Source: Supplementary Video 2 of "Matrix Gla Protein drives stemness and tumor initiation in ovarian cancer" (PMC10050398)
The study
The authors remove MGP from OVCAR3 human ovarian cancer cells by CRISPR-Cas9, or add it to COV318 cells, which have little or none, by lentivirus, and test how the cells behave.

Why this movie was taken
It is a mesothelial clearance assay, used as a model of early peritoneal colonisation. A spheroid formed from about 300 cancer cells is placed on a monolayer of MeT5A-RFP human mesothelial cells (red), in a transmitted-light image (grey). The spheroid is green; the paper does not state its label for this assay. There are two panels, each with one spheroid. The file carries no condition labels: from the text and video order they are probably COV318 control (left) and COV318 with added MGP (right), but both cell line and sides are inferred. Images are every 2 h; the printed clock runs from 0 to 48 h. Scale bar 100 µm.

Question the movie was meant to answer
What happens to the spheroid and the mesothelial layer beneath it over time, and do the two panels differ?

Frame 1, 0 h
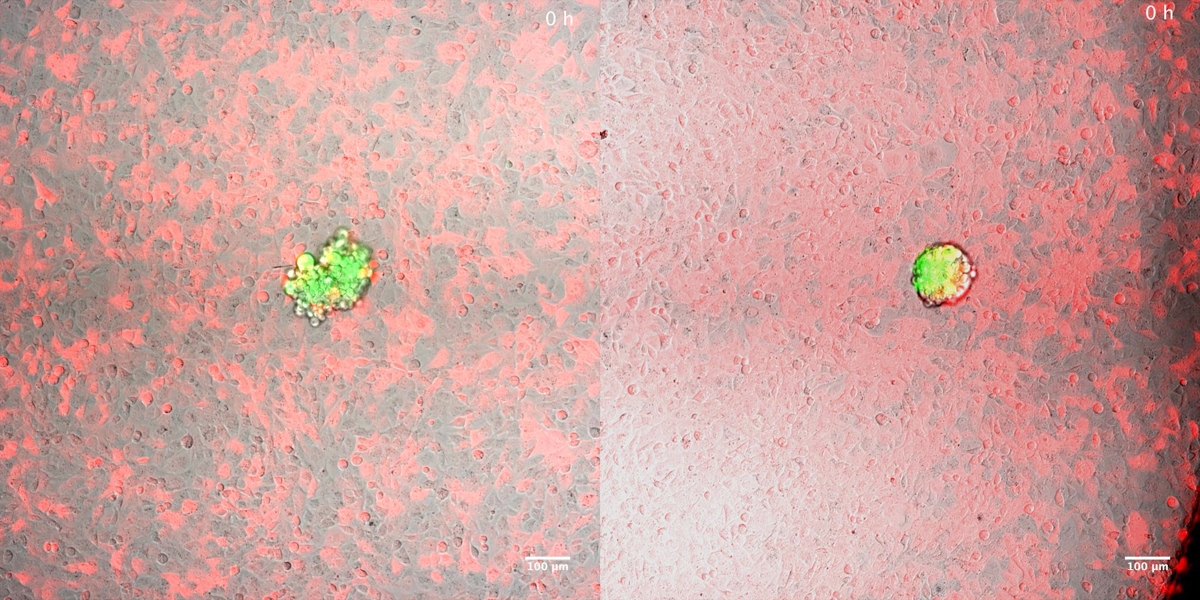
Ovarian cancer spreads largely by shedding cell clusters into peritoneal fluid, and this assay rebuilds the moment one lands on the mesothelium, the single-cell lining that covers the peritoneal organs. In other ovarian cancer models, spheroids grip the lining and its underlying matrix through integrins, notably α5β1 on fibronectin, and pull with actomyosin until mesothelial cells detach from the matrix and move aside. MGP is a secreted, vitamin K-dependent matrix protein, so it could plausibly alter cohesion within the spheroid, its adhesion or its traction; the paired panels probe whether it changes clearance.

At 0 h both spheroids sit on the lining as rounded masses, with no cells spreading outward and no cleared gap around them. The MeT5A cells form a continuous sheet, and RFP-poor patches still contain cells in transmitted light, so they reflect uneven expression rather than holes. Scattered round cells are probably dividing or loosely attached. The left spheroid is lobed, with loosely held cells at its edge, about 200 µm across; the right is compact and nearly spherical, about 140 µm. That may reflect different cohesion, or simply variation in assembly, and it means the two start with unequal footprints. Uneven illumination on the right makes RFP brightness unreliable for comparing the panels.

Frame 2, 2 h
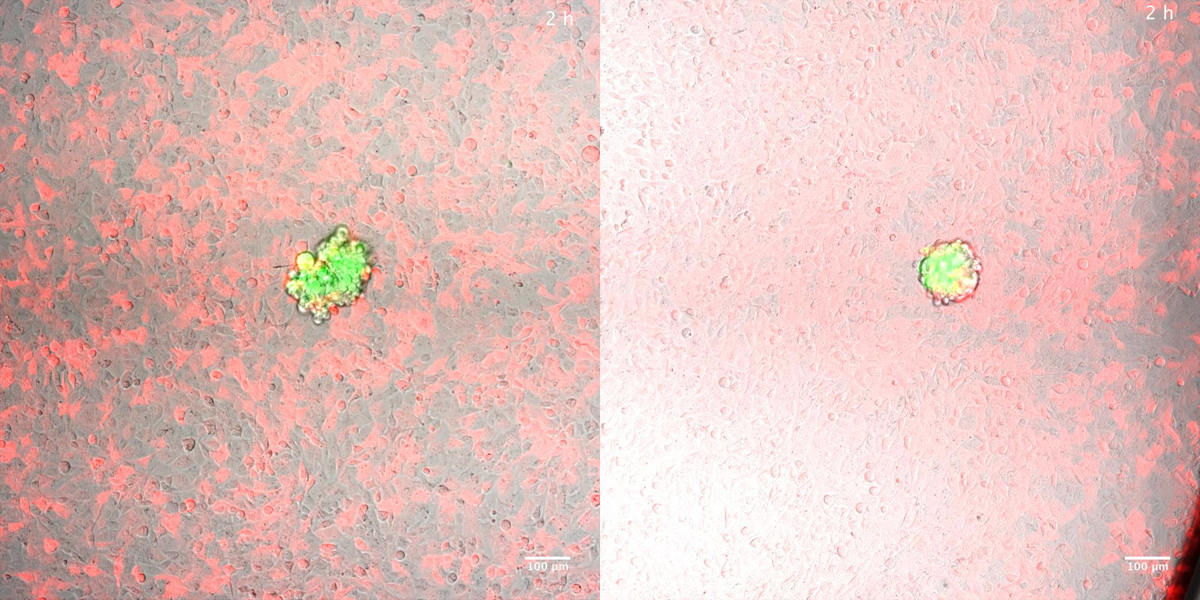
Both spheroids are still in the attachment phase: they rest on the lining without yet breaking through it. Neither has flattened or sent out spreading cells, and the MeT5A sheet still runs right up to their edges with no gap. In other ovarian cancer models, early integrin contacts must form and strengthen before actomyosin pulling can displace mesothelial cells, so a quiet first two hours is expected. Contacts may be forming underneath, where this view cannot show them.

The small changes are in the spheroids themselves. The left one looks slightly tighter, its lobes drawn a little closer, probably through cell-cell adhesion and cortical tension. The right one keeps its size, but its smooth outline is now knobbly with rounded surface cells. These cells may be loosening or rearranging, though slight rolling or a focus change could look similar. The paler mesothelium on the right reflects brighter transmitted light, not RFP loss. No difference in clearance has appeared.

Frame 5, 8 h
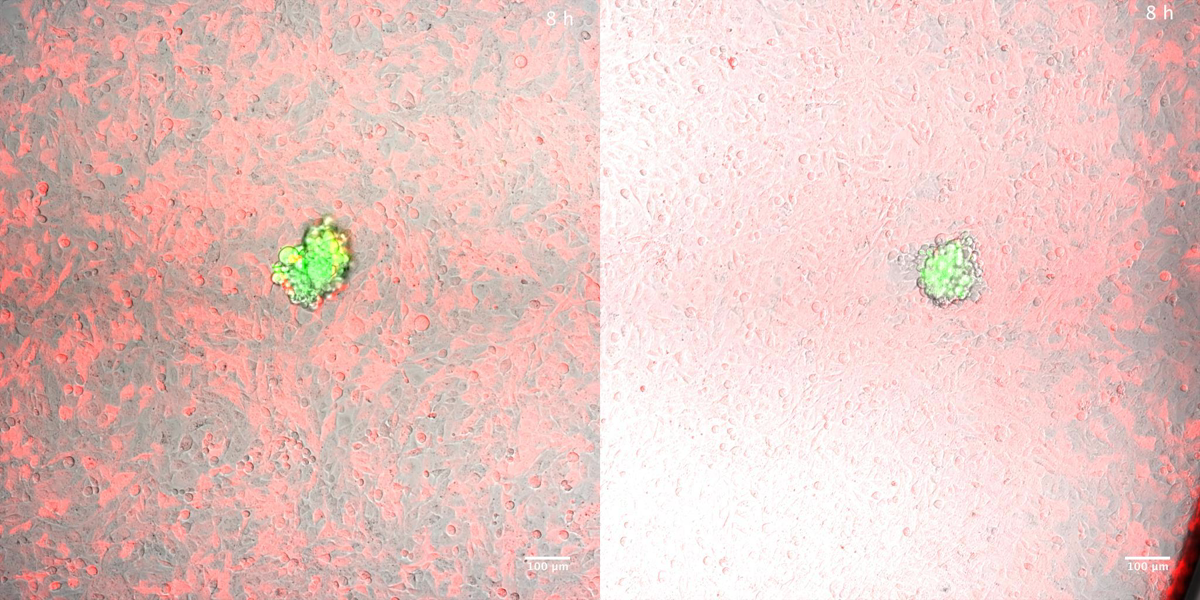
The right spheroid is gripping and loosening onto the lining, while the left one is still mobile on top of it. From 4 h, cells at the right spheroid's margin come loose, and by 8 h its compact outline has become an irregular fringe, extending furthest on its left side, while the cluster itself stays in place. This favours real rearrangement over rolling or a focus change. Edge cells have probably gained adhesions to the mesothelium or its matrix that compete with cohesion inside the cluster. An RFP-poor area now lies under the left fringe and a small one touches the right edge; the left one adjoins a patch that was RFP-poor from the start, so it cannot yet be called clearance. RFP seen through the spheroid also falls to the level of RFP-poor areas by 8 h, as expected if mesothelial cells beneath it move out, though flattening or focus could contribute. The fringe is largely unlabelled, so its identity is open.

The left spheroid slides or rolls about 45 µm across the lining between 2 and 8 h while the MeT5A sheet around it stays put, which suggests weak anchorage. It keeps its lobes and shows no comparable spreading, and the sheet still meets it. The right is ahead, though the spheroids' unequal starting compactness prevents attributing this to MGP.

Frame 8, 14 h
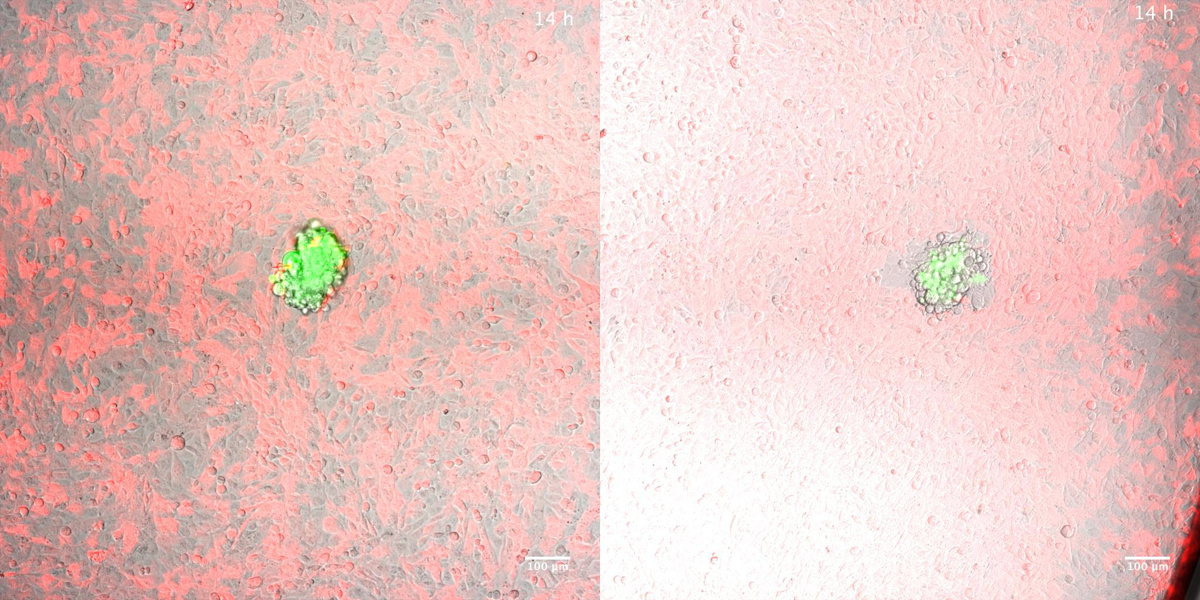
The right spheroid is now probably displacing the lining, while the left one has settled and is rounding up. The RFP-poor areas on the right spheroid's left and right flanks, already present at 8 to 10 h, enlarge and sharpen, and the total RFP-poor footprint including the spheroid grows by about 40% from 8 h, to roughly 34,000 µm². The enlargement follows the active margin, as expected if edge cells spread and pull mesothelial cells away, although RFP-poor MeT5A cells could still make up part of it. A labelled protrusion or cell pushes out on the right flank from 10 h, so at least part of the fringe is cancer cells; its flat neighbours carry no visible label. The core loosens into separate rounded cells.

The left spheroid stops travelling across the sheet, its lobes merge and its notch fills into a smoother oval, suggesting that cohesion and cortical tension still outweigh spreading on the lining. RFP seen through its centre fades over these hours, about 6 h later than in the right spheroid, so mesothelial cells beneath it may also be leaving, although focus or compaction could do the same. Its neighbouring MeT5A cells keep shuffling without opening a gap. The panels are diverging, but the cause remains unproven with one spheroid each.

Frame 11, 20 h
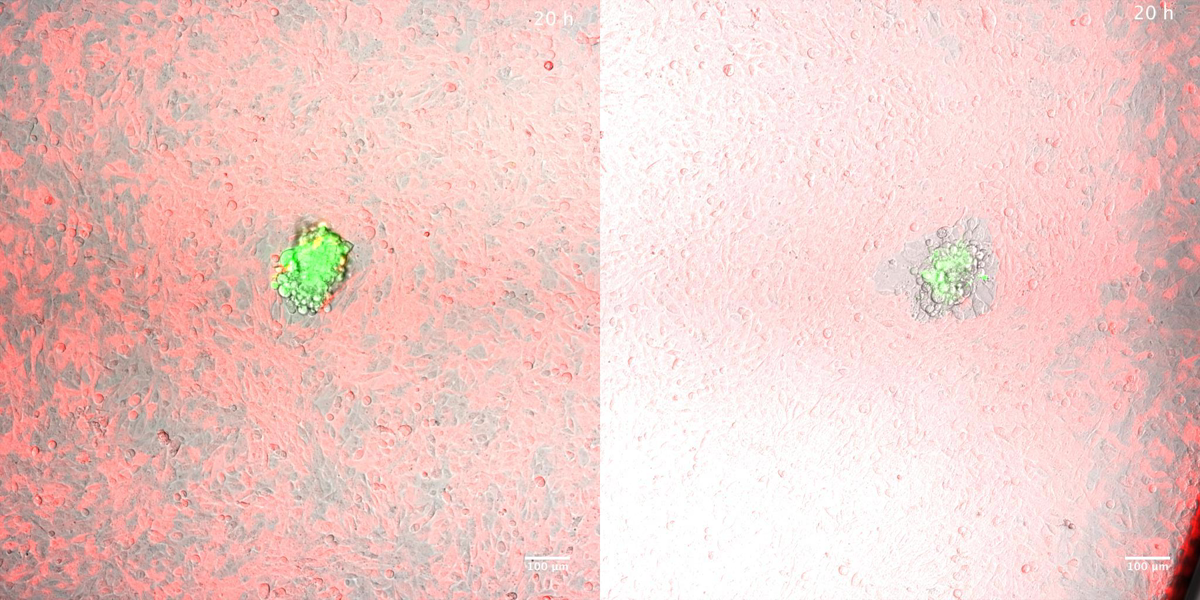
The right spheroid is consolidating its foothold: the RFP-poor patches at its flanks now join into a fairly continuous zone around most of the cluster, still drawn out furthest on its left side. Its steady growth from 14 to 20 h, always centred on the spheroid, strengthens the case for mesothelial displacement over chance RFP-poor cells. The zone contains flat and rounded cells, so it is not bare; unlabelled or weakly labelled cancer cells probably occupy the space. The labelled core looks smaller and more broken up, as expected if cells leave it to spread, though label loss or death could contribute.

The left spheroid stays compact but shows its first signs of spreading. A small RFP-poor pocket with a few rounded cells opens under its lower edge by 20 h, and a flat, weakly labelled patch appears beside its upper left flank, probably a cancer cell moving out. Both are still too slight to compare with the right. RFP-positive cells or fragments cling to its surface, perhaps mesothelial cells caught there. Well away from it, two rounded MeT5A cells break into blebbed clusters, one by 16 h and another by 20 h, probably by apoptosis. Their distance suggests background turnover rather than clearance.

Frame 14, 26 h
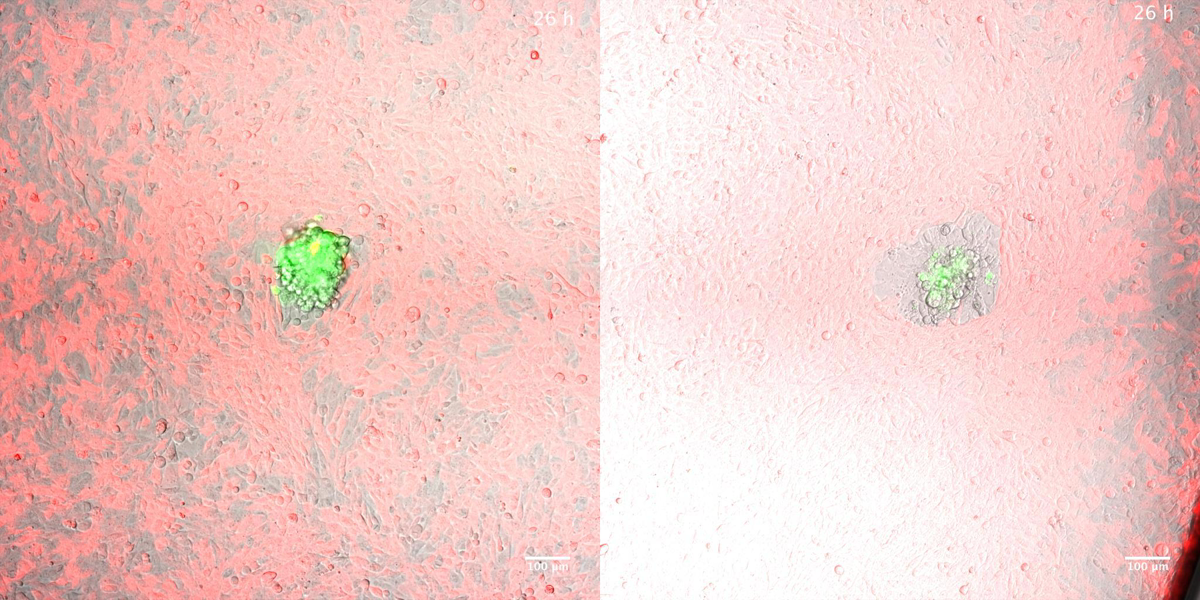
The right spheroid is turning its patchy foothold into a single clearing. The RFP-poor zone fills in on its left flank and above, until a sharp, smooth border encloses an area roughly 250 µm across. That clean edge, with the MeT5A sheet continuous outside it, argues further against chance RFP-poor cells and fits a lining pushed or pulled back. Inside, rounded cells still surround the labelled core, while much of the outer zone holds flat cells with little or no label, probably thinly spread cancer cells, though some exposed matrix is possible. The core stays in place but loses about a sixth of its label, so cells are leaving it, shedding label or dying while the margin advances.

The left spheroid remains a dense mound, but it is not inert: the RFP-poor pocket under its lower edge persists and becomes better defined, bordered by elongated MeT5A cells. It holds rounded cells, and by 26 h a granular, weakly labelled cell lies in its left corner, so spheroid cells are probably moving into it. Rounded MeT5A cells gather on its left by 26 h, either dividing or detaching. Clearance is now clearly greater on the right, but one spheroid each cannot assign this to MGP.

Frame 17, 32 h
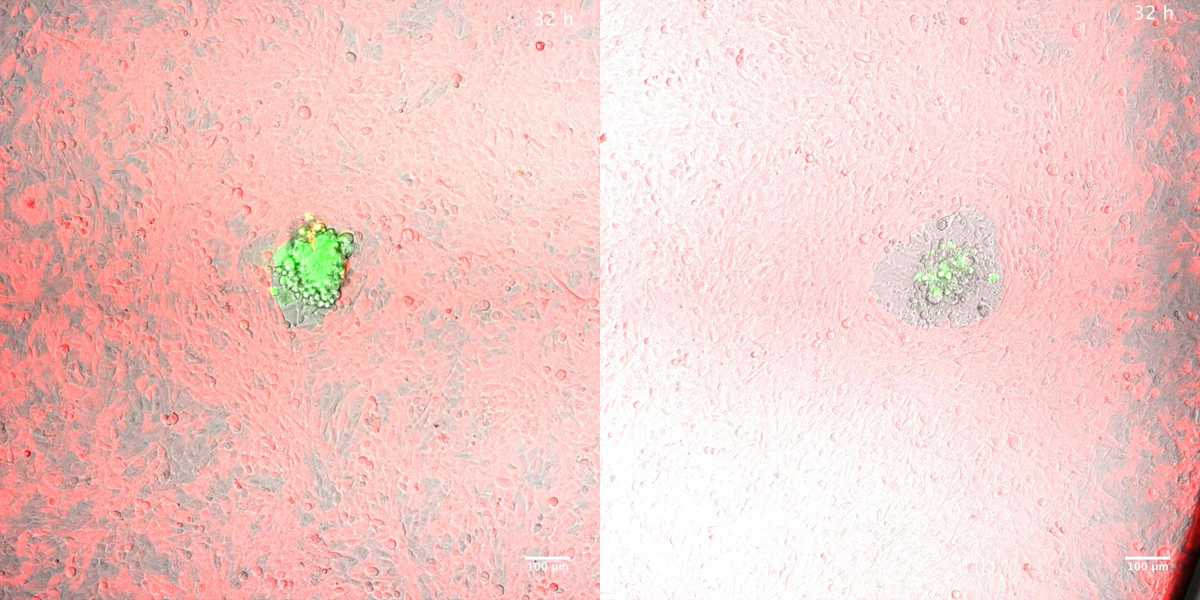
The right spheroid has mostly opened its clearing and now widens it slowly. The RFP-poor zone rounds out and grows by about an eighth, to roughly 56,000 µm² or about 270 µm across, mainly on its left and upper sides, where the indented border fills in. Its core cells look flatter and more scattered and their label keeps fading, suggesting that the mound is spreading into the cleared space while some of its cells lose label or die. The MeT5A border stays sharp and does not close back in.

The left spheroid is now making a real, though small, clearing. The pocket under its lower edge widens steadily into a wedge lined by elongated, aligned MeT5A cells. It contains flat cells without obvious label and a granular, weakly labelled cell at its left side, which ties the wedge to spheroid cells spreading out. The labelled mass remains a cohesive mound, with RFP-positive material still caught at its top. The rounded MeT5A cells on its left thin out after 26 h without leaving a gap. Several are still round at 28 to 30 h, and blebbed clusters appear among them at 30 to 32 h, so division and death probably both contribute. The left therefore looks delayed or weaker at clearance, not incapable of it.

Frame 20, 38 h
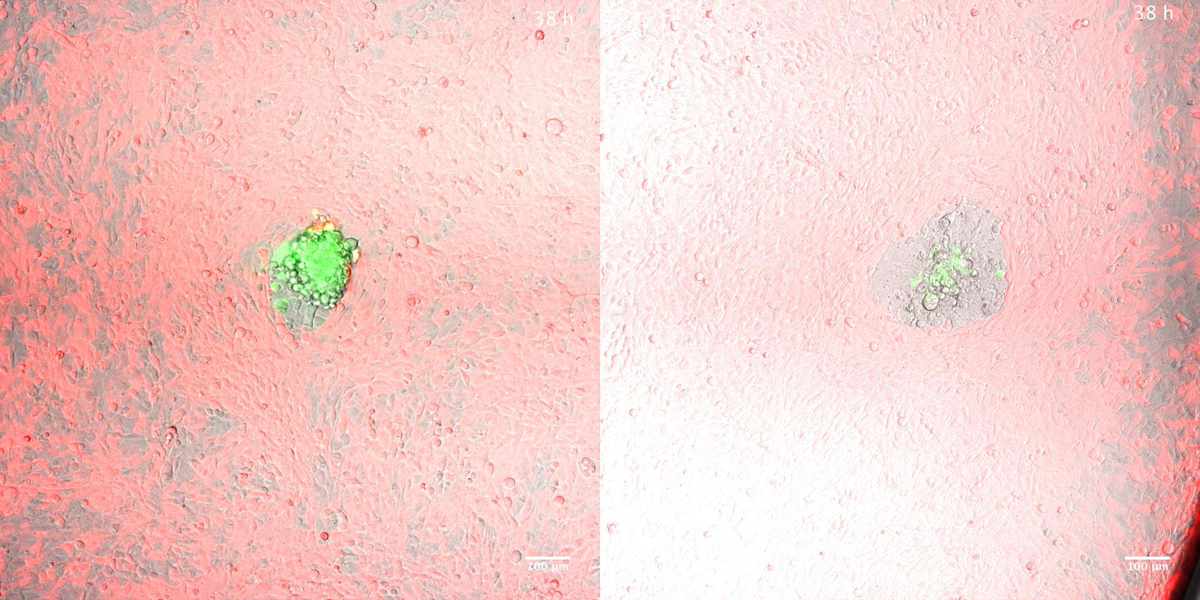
Both cancer colonies are now holding and slowly enlarging the ground they have taken. In the left wedge, flat cells pack edge to edge like paving stones. The granular, weakly labelled cell separates from the mound by 34 h and sits among them as a rounded patch, and a second, elongated cell below the mound also carries faint label. At least some are therefore spheroid cells spreading on the substrate, which makes bare matrix an unlikely explanation for the gap. The wedge extends a little along the lower left of the mound, where the labelled mass gives way to spread cells, but most of the mound stays cohesive.

On the right, the clearing creeps outward by less than a tenth of its area, mainly at its upper and left borders, to about 275 to 300 µm across. A labelled cell stays near the right border as it shifts outward, consistent with cancer cells occupying the frontier, while the label in the core continues to fade.

Away from the left spheroid, RFP-poor patches shift and partly fill as MeT5A cells move, and perhaps multiply. Both clearings persist despite this, so resident cancer cells probably block mesothelial return. The right still leads clearly in area.

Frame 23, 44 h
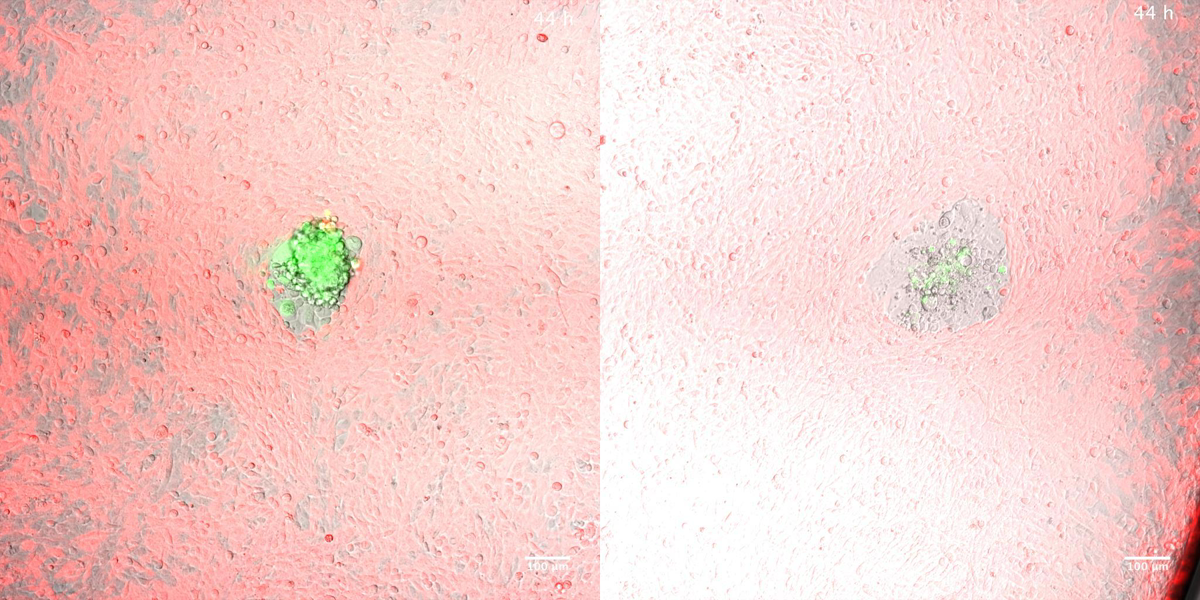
The right colony keeps its ground while its core breaks down. The clearing gains only about 5% in area, and its sharp MeT5A border still does not close in. Between 38 and 44 h the rounded core cells give way to fine granules, small dark bodies and a few swollen, vacuole-like cells, and about 30% of the remaining label is lost. This looks like death of many core cells, perhaps those that never gained a foothold on the substrate, though no death marker is present. The flat cells around them and a labelled cell at the right border remain, as expected if spread cancer cells hold the edge.

In the left wedge, the flat, tightly packed cells persist and the gap lengthens only slightly below the mound. The weakly labelled cell keeps its place among them, and a small RFP-positive body comes to lie in the wedge, perhaps a mesothelial fragment. A smooth, evenly labelled area on the mound's left flank broadens a little; it may be flattening cells or a swollen cell or sac. The mound itself stays cohesive and bright.

Far from this spheroid, a rounded MeT5A cell breaks into a blebbed cluster at 40–42 h, probably by apoptosis; at 44 h a rounded, granular RFP-positive body sits at that site, possibly its remains or a neighbour that has engulfed them. No hole follows, so the lining absorbs isolated losses, and scattered mesothelial death alone seems unlikely to explain the persistent clearings.

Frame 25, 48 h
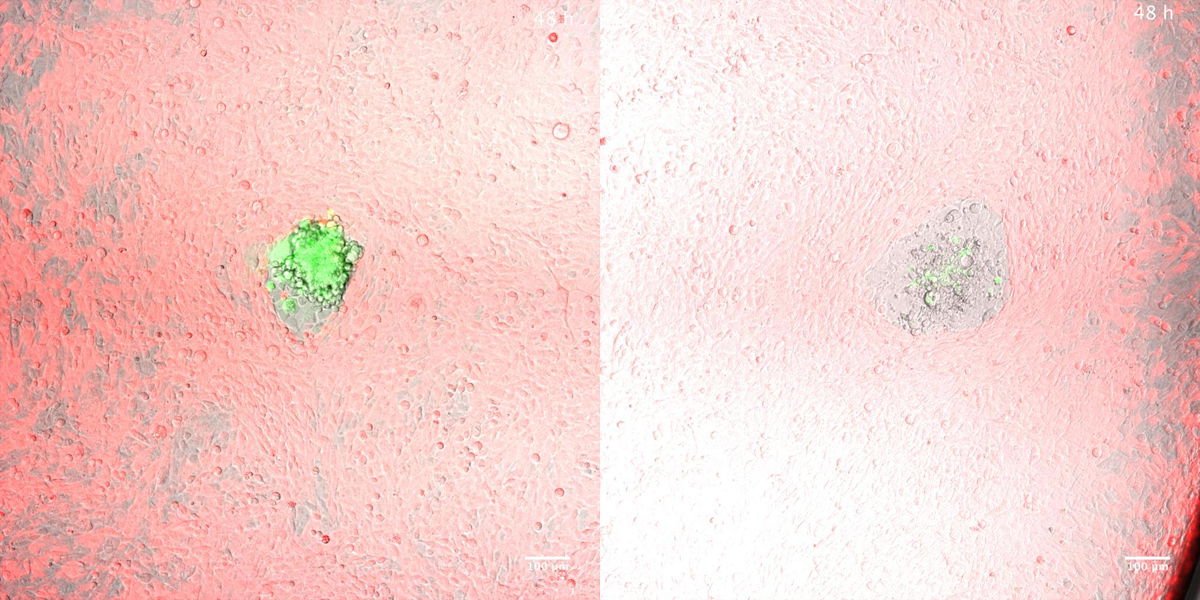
Both colonies end the movie holding their ground rather than advancing quickly. On the right, the cleared area reaches about 66,000 µm², some 300 µm across, with only small gains at its border, so spreading is probably near balance with resistance from the crowded MeT5A sheet. Its core is now mostly granular debris and scattered swollen cells, and its label has fallen by about half since 38 h. The flat unlabelled cells and the labelled cell near the right border persist, and the sheet does not move back in, so the surviving spread cells, rather than the mound, appear to keep the space open. On the left, the paved wedge survives with its flat cells, labelled cell and a small RFP-positive body, but the mound above remains cohesive, keeps its label and covers most of its footprint.

Over 48 h, the right spheroid started smaller yet cleared more, so greater initial size cannot explain its lead. The pattern fits stronger adhesion or traction relative to internal cohesion, and would suit a pro-clearance role for MGP if the right panel is the MGP-expressing one. Neither mechanism nor identity is shown here, and replicate spheroids are needed to separate an MGP effect from differences in starting compactness or mesothelial condition.

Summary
A landed ovarian cancer spheroid must attach to the mesothelium, loosen its internal cohesion and displace the lining. In other ovarian cancer models, integrin adhesion and actomyosin traction drive this (PMC8337086), and clearance goes with disaggregation and spreading of the cancer cells. Here, both spheroids sat on an intact MeT5A sheet at 0–2 h. The right spheroid loosened at its margin from 4 h and had an irregular fringe, with RFP-poor areas at its flanks, by 8–10 h. By 26 h these had joined into a sharply bordered clearing about 250 µm across, which slowed to about 300 µm by 48 h. Its core scattered, lost about 80% of its label between 8 and 48 h, and broke down into granular debris after 38 h, while flat unlabelled cells held the clearing.

The left spheroid instead slid or rolled about 45 µm over the lining by 8 h, then settled, rounded up by 14 h and stayed a cohesive, well-labelled mound. A small pocket beneath its lower edge opened by 20 h, became defined by 26 h and widened by 32 h into a wedge of flat cells, some weakly labelled. Neither clearing closed, so cells inside probably kept the mesothelium out.

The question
The movie partly answers the question. The right spheroid spreads and opens a large, lasting clearing, about 66,000 µm² including the spheroid, while the left stays mounded and opens only a late, small wedge, with a total footprint of about 39,000 µm². The 8, 26, 38 and 48 h frames show this divergence clearly, and the 0 h frame shows both starting on intact lining. Clearing beneath the mounds is only hinted at: RFP seen through them fades by 8 h on the right and by about 14 h on the left, which could mean displaced mesothelium or a change in focus or thickness.

The cause is not resolved. If the right panel is COV318 with added MGP, the result fits MGP promoting clearance, but cell line and sides are inferred. There is one spheroid per panel, and they began with different size and compactness and under different illumination.

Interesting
The right clearing far exceeds its labelled area, and most flat cells inside show little or no label, although transmitted light is not saturated there. Meanwhile the core's label falls steadily and its cells turn granular, whereas the left mound keeps its label, which makes general bleaching unlikely. The spread cells may have lost or diluted label, and many core cells may be dying. I am confident of the mismatch and the fading but not of the cause. A stable nuclear label in the cancer cells and a death dye would test this.

The MeT5A border around the right clearing becomes smooth and never closes, although the lining survives isolated cell losses elsewhere. Cancer cells may block or repel the sheet, or tension may smooth its edge. The persistence is clear; the mechanism is a guess. Removing the cancer cells, or cutting the border with a laser, would distinguish these.

RFP-positive material stays on the left spheroid to 48 h. Spheroids without visible label in the companion movie also carry RFP-positive material at their edge, so it need not be bleed-through from the cancer cell label. It could be captured mesothelial cells or fragments, or autofluorescent dying cells, and my confidence is low. Confocal imaging with a death dye, and a control spheroid without MeT5A-RFP cells, would help.

